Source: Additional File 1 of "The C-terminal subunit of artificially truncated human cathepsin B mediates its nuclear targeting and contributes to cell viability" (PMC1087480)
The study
Cathepsin B is a protein-cutting enzyme whose full-length form carries a signal peptide that sends it through the ER and Golgi to lysosomes. The authors make shortened forms tagged with fluorescent proteins, express them in cultured cells, and study where they go and what they do to the cells.

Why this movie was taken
It follows one shortened form over time. LCLC-103H cells (human large cell lung carcinoma) transiently express CB(SC)-EYFP, the single-chain form of cathepsin B without its signal peptide, fused to yellow fluorescent protein. Only transfected cells fluoresce. Widefield microscopy, 40×/0.60 objective, one image every 5 min for 195 min in total; the time since transfection is not given. The caption lists three views: phase contrast, fluorescence, and fluorescence in inverse grey (darker means more tagged protein). The file opens in phase contrast and ends in inverse grey, so the views seem to play one after another, possibly with repeats; this is not certain. No clock is visible in the first and last frames. Scale bar 10 µm.

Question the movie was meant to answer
Where is the tagged protein in the cell, and do its distribution and the cell's appearance change over time?

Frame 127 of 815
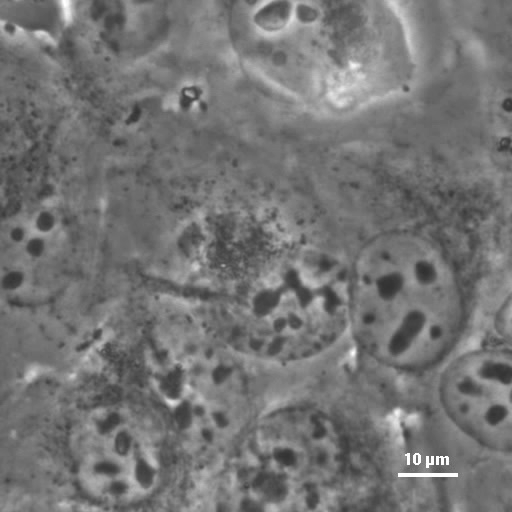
These are human lung carcinoma cells, a flat adherent layer in which some cells are making a misrouted protease. Normally, cathepsin B's signal peptide brings the new chain into the ER; the propeptide helps it fold and keeps it inactive until it has passed through the Golgi to acidic lysosomes. CB(SC)-EYFP lacks that signal peptide, so it should be made on free ribosomes and left in the cytosol, where it might stay diffuse, aggregate, or enter another compartment such as the nucleus. The experiment asks where it goes and whether the cell suffers.

In this phase-contrast view, contrast comes from refractive index, so neither the tagged protein nor the transfected cells can be identified. Most cells look spread and intact: the nuclei have smooth outlines and several dense nucleoli, as is common in tumour cells making many ribosomes. Beside the central nucleus, whose large nucleoli look joined in a chain, granules crowd into a dense cluster, probably lysosomes, other vesicles and mitochondria around the Golgi region. The cell at the upper edge is different: its bright border suggests that it is thicker and partly retracted, and it holds large, bright-rimmed bodies. It could be stressed, but one frame cannot show whether the construct is responsible.

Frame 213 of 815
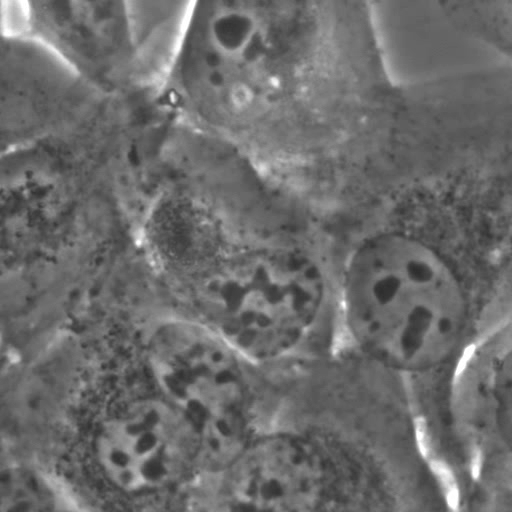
The cells are pulling apart and rearranging, while their nuclei stay intact. Bright-edged gaps open at the top of the layer and between the cells at lower right, where one cell and its nucleus shift outward. The central cell's border also sharpens as its nucleus moves a few micrometres away from its right-hand neighbour. Probably actomyosin tension is drawing the margins in as cell contacts loosen; ordinary carcinoma-cell motility or a wider stress on the culture could each do this.

The upper cell does the opposite: it loses its bright, rounded rim early on and later pushes a thin, irregular margin toward the central cell. That weakens my earlier suggestion that it was stressed, and its large dark bodies, despite their bright rims, may be nucleoli.

The central cell's granules stay gathered beside its nucleus, and the chained nucleoli persist. I see no blebbing or nuclear condensation, so there is no clear death yet, but without fluorescence none of this can be tied to CB(SC)-EYFP.

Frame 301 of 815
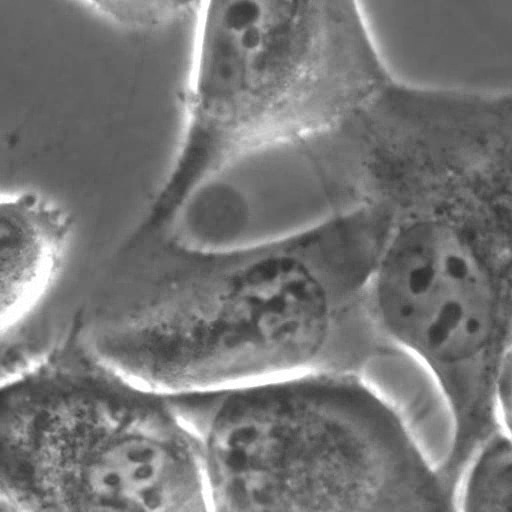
The layer is now coming apart as its cells contract and lose their neighbours. Retraction is slow at first, then accelerates: a wide cell-free space opens at upper left, briefly crossed by thin strands, probably retraction fibres still stuck to the substrate. A lens-shaped gap also grows between the upper and central cells, so the upper cell's earlier advance did not last. The smooth disc that appears in this gap late on could be a bleb or a detached fragment.

The central cell's lower edge thickens and brightens, and its compact granule cluster stretches into a band. Its nucleus turns by about 50° at the same time, tipping the chained nucleoli from level to steeply sloping, while the right-hand nucleus hardly turns. Cytoskeletal tension is probably redistributing organelles and turning the nucleus as the cell body narrows. The left-hand cell rounds up and carries small knobs, either early blebs or remnants of its retracting margin.

The clearly visible nuclei keep distinct nucleoli without obvious condensation, so this is contraction and detachment more than proven death. Because several neighbours retract together, light or culture stress remains as plausible as CB(SC)-EYFP.

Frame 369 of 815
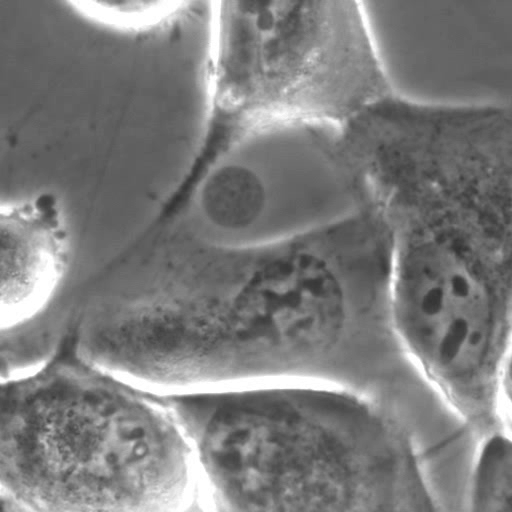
Contraction continues through the first part of this interval. The cell at the upper left edge rounds up strongly, leaving fine lines on the substrate, probably retraction fibres. The left-hand cell's knobs swell into a dark cluster, more like blebs or shed fragments than passive remnants. The lower-left cell thickens at its edge and acquires a small ringed vesicle beside its nucleoli, and the right-hand nucleus narrows as a bright border separates its cell from the central one.

The central cell, however, seems to extend a thin sheet across the former crescent gap, probably a lamella, so it is still adherent and motile. The disc between the upper and central cells persists and stays round, which favours a detached fragment over a short-lived bleb.

Nuclei remain uncondensed, so death is still unproven. Then everything, even fine granules, becomes motionless. Living cells would not freeze together, so this is probably a held image, not recovery or arrest.

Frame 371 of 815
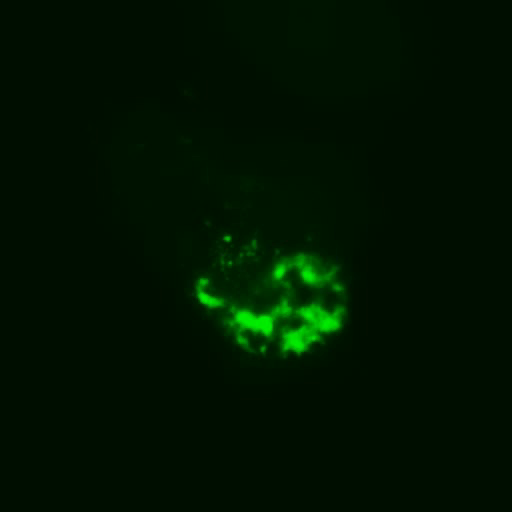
The central cell now stands out as the probable expresser, with its CB(SC)-EYFP packed into dense patches mainly within the nucleus rather than spread evenly through the cytosol. The movie has switched to fluorescence, supporting the held-image reading, and the pattern fits the first phase image, so the series has restarted and this is not a five-minute change.

The largest patches lie inside the central nucleus and fill the spaces between its chained nucleoli. The nucleoli themselves appear as gaps, with roughly a third of the signal around them. Clumps heaped outside the nucleus should not mould themselves around nucleoli, so the likeliest reading is that the protein entered the nucleus and bound or aggregated in the nucleoplasm. Without a DNA or envelope marker, some protein could still lie above, below or beside it. A crescent just beyond the nuclear edge and fine puncta over the granule cluster may be cytoplasmic aggregates or vesicles, and a very weak haze fills the rest of the cell.

The upper neighbour glows faintly, from weak expression or autofluorescence; the others show no clear signal, although several contracted. That leaves shared stress, such as light or culture conditions, as a plausible cause of their contraction, unless they express it below detection.

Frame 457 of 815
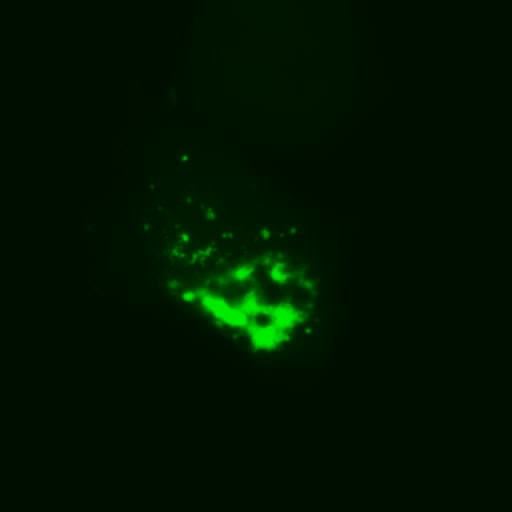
The expressing cell is gathering its nuclear CB(SC)-EYFP into fewer, more continuous masses, as expected if misfolded or sticky protein self-associates in the nucleoplasm. Early on, separate patches draw together into a thick wedge around a persistent round void, which coincides with one of the small paired nucleoli. The crescent joins the wedge, then partly pulls away again as a small bead, so coalescence is not one-way. Total signal hardly changes, which favours redistribution over new synthesis or loss, although a focus shift early in the series may exaggerate the merging.

The nucleoli keep their arrangement in the phase series and stay dark in fluorescence while the deposits rearrange around them, which strengthens the nuclear reading. The whole mass also moves away from the right-hand side, as the central nucleus did, supporting this cell's identity and the restart. The wedge's outer end reaches an indistinct nuclear edge, so some of it may be perinuclear.

Meanwhile, new puncta appear across the cytoplasm and shift individually, while the fine cluster over the granules persists and brightens. They may be small aggregates or protein in vesicles, perhaps autophagic, though the focus change could reveal some of them.

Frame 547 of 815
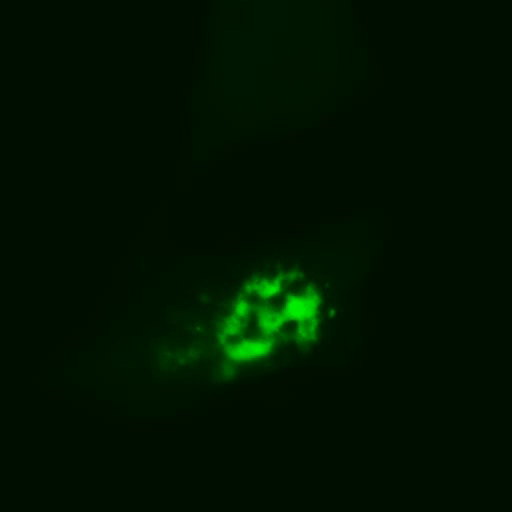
The expressing cell turns its nucleus and CB(SC)-EYFP deposit together while it contracts around them. The thick bar swings from the left flank to the underside and the round void follows toward the right, about 50° in all, slowly at first, then faster, then nearly stopping. The nucleoli turned through about the same angle at the same time in the phase series, and they still fit the gaps between the patches. The deposit is therefore being carried by a rotating, narrowing nucleus. Without a DNA marker, part of the bar could still be a juxtanuclear aggregate pressed against it.

The scattered puncta are drawn toward the mass and mostly disappear, while the fine cluster dims and shifts to its lower left, keeping with the granule band seen in phase. Retracting cytoplasm could carry them there, but cell thickening would also push them out of focus, so their loss does not prove degradation.

Faint cytoplasmic signal outlines a lens-shaped gap below the upper cell, matching the phase series. That neighbour brightens weakly as it narrows; thickening, low expression or autofluorescence could each contribute.

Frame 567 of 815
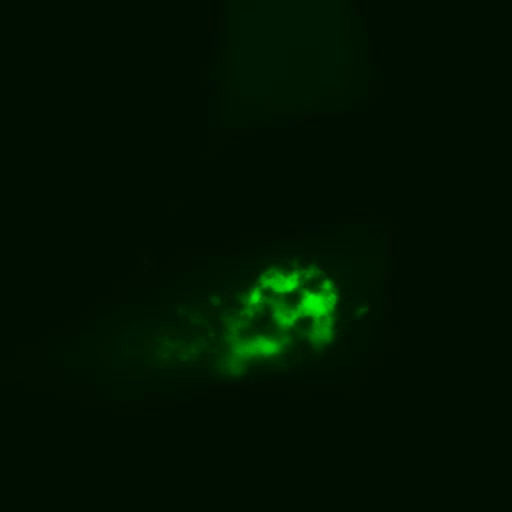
The expressing cell is now shifting its nucleus, and the CB(SC)-EYFP inside it, toward its right-hand side, and the earlier turning has nearly stopped. The deposit's leading patches move almost 3 µm in 20 min, the same distance that the nucleoli and nuclear edge moved over the matching stretch of the phase series. The lower bar moves less, the small tail less again, and the fine cluster on the trailing side under 1 µm, so the gap on the left widens. The patches probably travel with the nucleus, while the lagging bar and tail suggest a deforming lower nuclear edge or protein lying partly outside it.

A bead on the leading side moves about 5 µm, faster than the deposit, lengthening and dimming. It is probably a separate cytoplasmic aggregate or vesicle, carried by transport or by an advancing margin.

The lower bar and left flank dim and blur more than the leading patches. Uniform bleaching would not do this alone; tilting out of focus probably contributes, as the lower nuclear border also blurs in phase, so protein loss is unproven. The faint upper neighbour retracts further, so the layer keeps separating.

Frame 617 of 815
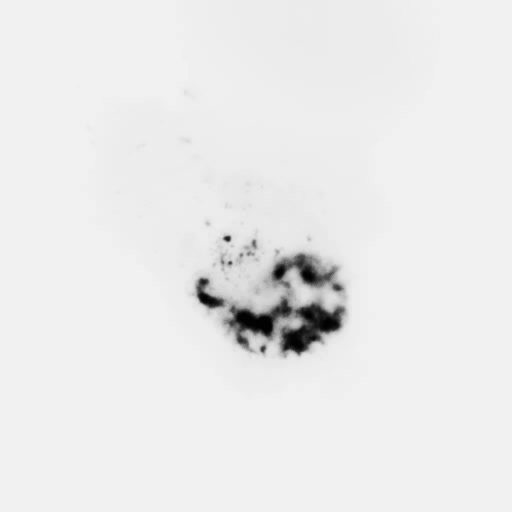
The expressing cell has not remodelled its deposit this suddenly. The CB(SC)-EYFP pattern stays frozen through the last fluorescence frames, probably another held image, and the series then restarts in inverse grey: the separate patches, detached crescent and fine puncta seen early in the fluorescence run are back.

At this early stage, most CB(SC)-EYFP already sits in dense clumps, with only a weak diffuse pool tracing the cytoplasm toward the upper left. That suggests aggregation or tight binding began before imaging. The clumps' outer edges follow the smooth, rounded contour of the nucleus, and the pale gaps between them match its nucleoli, which favours confinement within the nuclear envelope over random cytoplasmic aggregates. The puncta cluster in the contour's open side, over the granules beside the nucleus, and may be small aggregates or vesicles.

The upper neighbour again has a faint, broad haze; weak expression or autofluorescence both remain possible.

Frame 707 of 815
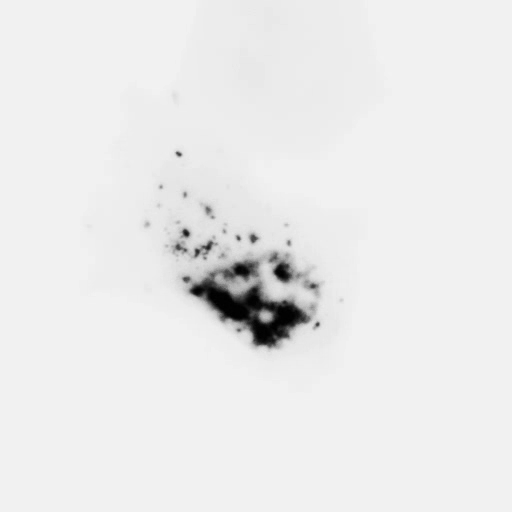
The expressing cell is compacting its nuclear CB(SC)-EYFP deposit while more of the protein becomes visible in small cytoplasmic bodies. This is the same series in inverse grey, so it sharpens the earlier reading but is not independent evidence.

The separate patches close up quickly at first, and the crescent joins them. A ring then closes around a round void that barely changes, because it is a small nucleolus that excludes the protein. The crescent thins into a bead, but the bar later tilts back against it as the upper patches spread toward its side. A faint arc bounds the right side, as protein lining the nuclear edge would, while the far left of the bar reaches an indistinct border and could be partly perinuclear.

Discrete puncta sharpen over several steps, from about 15 to nearly 30 within the first hour, then decline. A prominent one toward the upper cell then travels about 7 µm toward the deposit in some 40 min, before and as a gap opens there, favouring transport with retracting cytoplasm, though motor-driven transport is possible. The fine cluster persists as a band over the granules beside the deposit, suggesting tethering, perhaps to vesicles. Total signal stays nearly constant, arguing against wholesale clearance.

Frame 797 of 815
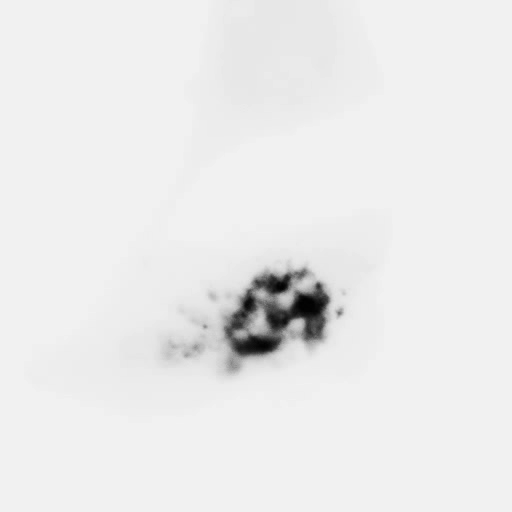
The expressing cell is reorienting as a whole, turning its nucleus and carrying the CB(SC)-EYFP deposit round rather than rebuilding it. This is the same series replayed, so it refines the earlier fluorescence reading without confirming it independently. The thick bar swings from the left flank to the underside, fastest mid-interval, while the fine cluster travels from above left to below left of the deposit. The faint cytoplasm, which first extended up and left, ends as a process down and left. Nucleus, granules and cytoplasm therefore turn in the same sense, by about 50° for the nucleus. In another carcinoma line, nuclei turn with their cytoplasm at a similar rate and need myosin II (PMC12387757), so actomyosin is a probable driver here, though untested.

The ring around the nucleolar void opens below, and a bead parts from the bar, then blurs. The deposit is therefore cohesive but deformable. Its gaps still match nucleoli, so most of it is probably nuclear, although the bead and the bar's outer end may not be.

Cytoplasmic puncta shift with the receding upper margin, then mostly vanish. Blurring of the cluster suggests focus loss contributes, so clearance is unproven. The persistent diffuse haze argues against wholesale membrane rupture.

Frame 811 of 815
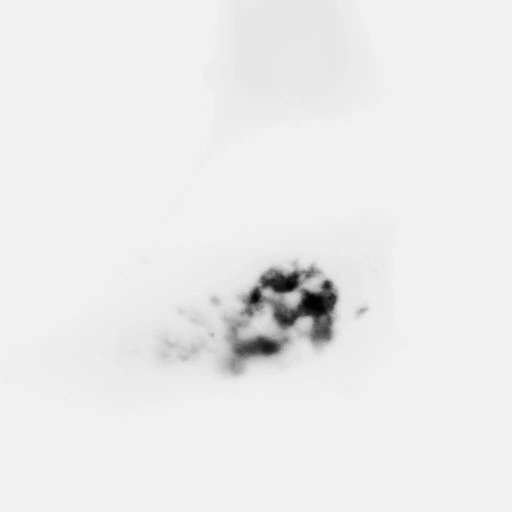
The expressing cell ends the series stretching out rather than shrinking: its faint CB(SC)-EYFP haze lengthens toward the lower left and reaches about 2 µm further on the right, where it fills up to the retreating neighbour. The cell therefore remains adherent and motile. This replays the closing fluorescence steps, so it is not independent evidence.

The nucleus advances with this margin, and the deposit follows unevenly: its right-hand patches advance most, the lower bar less, and the tail and fine cluster least. The bead ahead of it lengthens and moves away, but stays within the faint cytoplasm, so it is probably an aggregate or vesicle carried by transport or the advancing margin.

The bar and left flank blur and pale most in the final step, while the right-hand mass stays dense. Defocus could explain this, so dispersal or degradation is unproven. The upper neighbour's trailing strand withdraws further. The series ends with most CB(SC)-EYFP still in patches between the nucleoli of an uncondensed nucleus, and no clear death.

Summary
Cathepsin B normally enters the ER through its signal peptide. CB(SC)-EYFP lacks that peptide, so it is probably made in the cytosol; here most of it ends up in the nucleus. Each view replays the same 195 min in 5-min steps.

At the start (frames 127, 371, 617), one cell already holds dense deposits between the nucleoli of its nucleus, plus a crescent, fine puncta and a weak diffuse pool. Over about the first 90 min, the deposits join around a nucleolus, and more puncta appear as cells begin to separate. From about 90 to 175 min, neighbours contract and gaps widen. The expressing cell reshapes and its nucleus turns by about 50°, carrying the deposit, while many puncta leave view (301, 547, 797). In the last 15–20 min the cell stretches and its nucleus advances almost 3 µm (567, 811). It remains attached, without clear blebbing, nuclear condensation or loss of its diffuse pool.

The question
Largely answered for location. Most CB(SC)-EYFP lies within the nucleus, with a minority in cytoplasmic puncta and a diffuse pool. Compared at matching times, the deposits fill the nucleoplasm between the phase-dark nucleoli, which carry only about a third to half of the surrounding signal, and they rotate and shift with those nucleoli (127 with 371; 301 with 547). In the companion movie, the double-tagged form also fills nuclei around dark nucleoli. Widefield images without a DNA or envelope marker cannot exclude that the crescent and the outer end of the bar are perinuclear.

Distribution changes: deposits coalesce, then turn and deform with the nucleus (617–811). Total signal is nearly steady for about 90 min, then falls by roughly 15%; bleaching or defocus could cause that. Fading puncta may also be defocused. The cell narrows, reshapes and later stretches (127–369, 797–811). One clearly expressing cell, without a control, cannot show that the construct caused this.

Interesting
1. The protein enters the nucleus but avoids nucleoli, and is clumped rather than even. A nuclear pool is not unique to this construct: tagged full-length cathepsin L reaches nuclei in colorectal carcinoma cells (PMC4610946). The expressing cell's nucleoli are joined in a chain, unlike its right-hand neighbour's, so deposits might deform them. Exclusion is clear; altered nucleoli are doubtful, because the lower neighbour also has irregular ones. Confocal imaging with DNA, lamin and nucleolar markers would test this; FRAP would show whether the protein is mobile.

2. Fine CB(SC)-EYFP puncta overlie the granule cluster beside the nucleus and move with it as the cell turns (127, 617, 811). They could be small aggregates or autophagic capture of misrouted protein. Their position is clear, the mechanism speculative. LC3 and LAMP1 co-labelling, with autophagy inhibition, would separate these.

3. Left-hand neighbours without clear signal round up more than the expressing cell (369, 811), so light or culture stress, or undetected expression, may drive the contraction. In the companion movie many expressing cells round up and bleb, and its caption limits death to expressing cells; this cell may therefore have been imaged too early or respond differently. Untransfected, EYFP-only, catalytically inactive and unilluminated controls would test this.

